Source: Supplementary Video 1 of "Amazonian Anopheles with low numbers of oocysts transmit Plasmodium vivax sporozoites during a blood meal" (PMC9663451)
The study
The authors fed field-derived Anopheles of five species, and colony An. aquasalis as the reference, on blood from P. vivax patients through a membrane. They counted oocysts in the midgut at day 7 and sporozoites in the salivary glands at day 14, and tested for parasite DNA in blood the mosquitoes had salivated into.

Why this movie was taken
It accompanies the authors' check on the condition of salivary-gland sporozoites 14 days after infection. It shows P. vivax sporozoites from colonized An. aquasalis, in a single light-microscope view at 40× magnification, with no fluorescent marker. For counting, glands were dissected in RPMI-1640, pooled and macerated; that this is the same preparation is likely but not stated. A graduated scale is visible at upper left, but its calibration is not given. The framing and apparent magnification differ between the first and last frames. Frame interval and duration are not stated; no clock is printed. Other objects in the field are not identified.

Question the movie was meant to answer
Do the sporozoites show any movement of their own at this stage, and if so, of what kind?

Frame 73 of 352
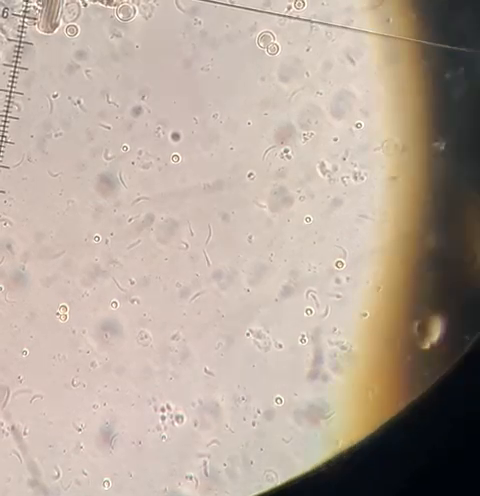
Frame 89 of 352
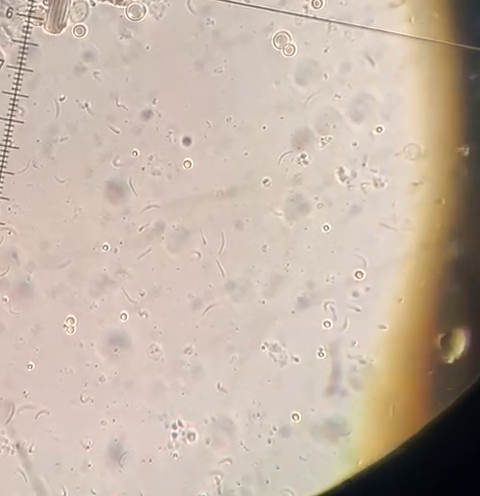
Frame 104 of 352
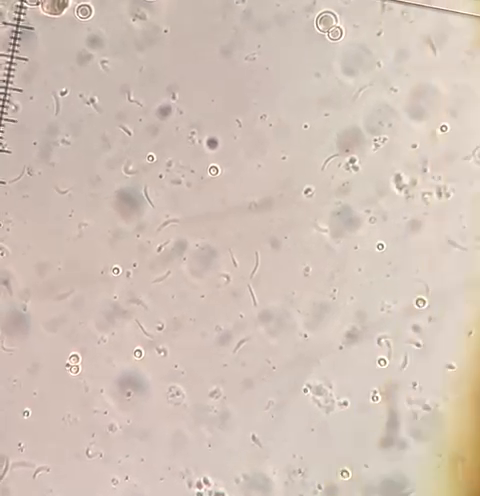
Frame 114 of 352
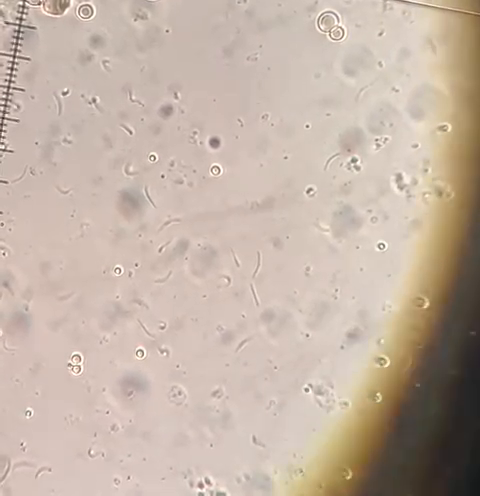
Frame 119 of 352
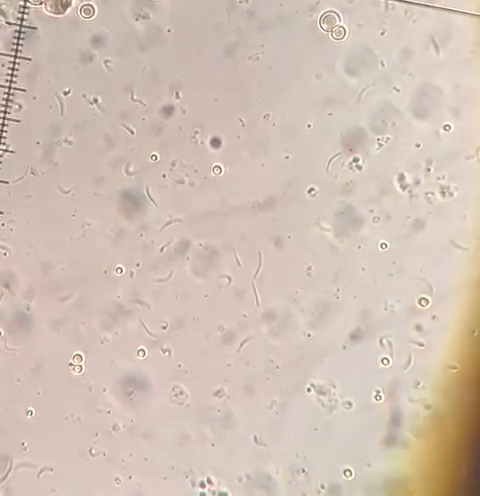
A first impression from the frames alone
One sporozoite keeps turning the same way, perhaps further than random turning predicts. The frames show this cell leaning one way early, upright around frames 264-303 and leaning the other way at frame 352. The summary puts the total at about 80 degrees, with no clear reversal between the frames compared. The summary gives typical freely turning cells 4-9 degrees over 16 frames. Random turning grows with the square root of time, so 352 frames should give roughly 19-42 degrees whatever the frame rate. This turn is about two to four times that. A biased torque is therefore worth testing. It could come from shear in the weak current, contact with a neighbour, or weak motor activity near the glass. In rodent malaria, gliding sporozoites circle with a preferred handedness. Picking the most extreme of dozens of cells could also explain it, so the thermal account in my summary is plausible for most cells but less secure for this one.

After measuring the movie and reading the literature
One malaria parasite turns steadily without gliding
Of 20 loose, reliably tracked malaria sporozoites in one film, 18 turned no further than random wobbling predicts, while one turned steadily by nearly 90 degrees (and a second, less clear one turned about as far the other way) without gliding, and the cause is untested.

The tests that would settle the cause cannot be run: there is no killed or drug-treated preparation, no second film, no suitable free debris, and too few loose particles to measure flow at the cell. What follows is about motion, not mechanism.

The sporozoites here are mostly loose, curved rods that wobble above the glass. The first reader noticed that one, just below the end-to-end pair, kept turning the same way. It did. After aligning every frame to fixed debris, its long axis swung from 27 to about 113 degrees, close to a straight line in time, with about 45 degrees in each half of the film. A second angle method agrees within 1.5 degrees, and a stuck neighbour stayed within one degree. There were small reversals.

Is it just the most extreme of many? I tracked 20 loose cells reliably. Eighteen of them together turned exactly as far as random wobbling predicts: 25.2 degrees rms against 25.5. Cell 37 stands out, and cell 1 near the top edge turned 84 degrees the other way, though its curve reverses in view, so part of that is rolling. With the choice of the extreme cell allowed for, so persistent a walk has P between 0.0003 and 0.018 depending on step length. Not every test agrees: total turn judged by each cell's own wobble gives P=0.10, counts of step direction are unremarkable (P=0.41 and 0.14), and assuming serial correlation of 0.2 takes some values past 0.05. The test was also chosen after seeing the tracks. Steady bias in 1 of 20 cells is therefore likely but not proven.

It is not gliding. Cell 37 advanced only 0.6 body lengths, on a path three times tighter than its own curve; cell 1 barely advanced. It is not waving on one tip, since both ends swung equally. It is not a handed behaviour: the two cells oppose each other and 12 of 20 turn one way. A shared swirl was not found either, which counts against a simple current; a local surface or flow effect remains the most ordinary cause, with chance next. Weak motor activity is possible but has no positive support: the apparent link between advance and turning appears in the stuck cell too.

The paper cites the film as showing motility and viability; none of its five figures or two supplements shows sporozoite movement. The nearest work opened, on rodent sporozoites, found that without albumin most float and none circle (PMC6498664), consistent with this film if its medium was the albumin-free one. What is left as new is the per-cell turning record of unattached P. vivax sporozoites: a modest result.

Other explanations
1) Pure random turning, extreme cell picked out: about 30%. For: the other 18 cells fit it exactly; total turn with each cell's own spread gives P=0.10; sign counts P=0.41 and 0.14; some serial-correlation nulls exceed 0.05. Against: persistence P 0.0003-0.018 under independent steps, and a second outlying cell. The statistic was chosen after seeing the tracks. 
2) Slow, slipping motor activity: about 10%. For: steadiness; net axial advance. Against: path does not match the body curve; advance is in the drift direction; axial-turn step correlation (-0.58) is matched by the stuck cell (-0.56). 
3) Waving on one attached tip: about 5%. For: known in albumin-free medium. Against: both ends of cell 37 moved about equally, 16 and 17 px. 
4) Rolling or tilting seen as in-plane turning: about 4% for cell 37 (length 20-24 px after frame 121, body curve constant at 27 px). A serious concern for cell 1, whose curve reverses. 
5) Camera, zoom or tracking artefact: about 1% for cell 37.

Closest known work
Nearest: PMC6498664, opened at passages. P. berghei sporozoites without albumin mostly float with random movement set by fluidics; a few are fixed or wave; none circle. Same: loose, non-gliding cells. Differs: species; turning of floating cells not analysed in the passages read. Left as new: per-cell angle tracks of unattached P. vivax sporozoites, 18 of 20 matching random turning and one clear outlier. 
PMC8557484, opened at passages: classes gliding, patch gliding, waving, attached, floating; gliding follows the body curve. Differs: P. berghei; no steady turning of floating cells in the passages read. 
PMC3402405, opened at passages: 75% counterclockwise and 9% clockwise gliding at 1.7 um/s in P. berghei. Differs: true gliding in Matrigel. 
PMC10598059 and PMC12884444 seen only in search results.

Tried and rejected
Gliding along the body curve: rejected for cell 37. Shared swirl: not found. Common handedness: 12 of 20 loose cells positive. Persistence as a population trait: halves correlate at Spearman 0.31, P=0.15, over 23 tracks and 0.09, P=0.72, without the two outliers. Axial-turn coupling: same in the stuck cell. Large axial advance as a special feature: cell 32 advanced 28.9 px while turning -4 deg, and advance does not track turning across cells (r=0.00). Sign-count test: not significant. My first submission's P values (0.0075, 0.0006) came from one step length and one starting offset; replaced by the range in a check. Local flow: mostly fixed dots and few loose ones, not enough to measure shear. First registration script failed. Frame rate and scale are unknown, so no physical speeds are claimed.

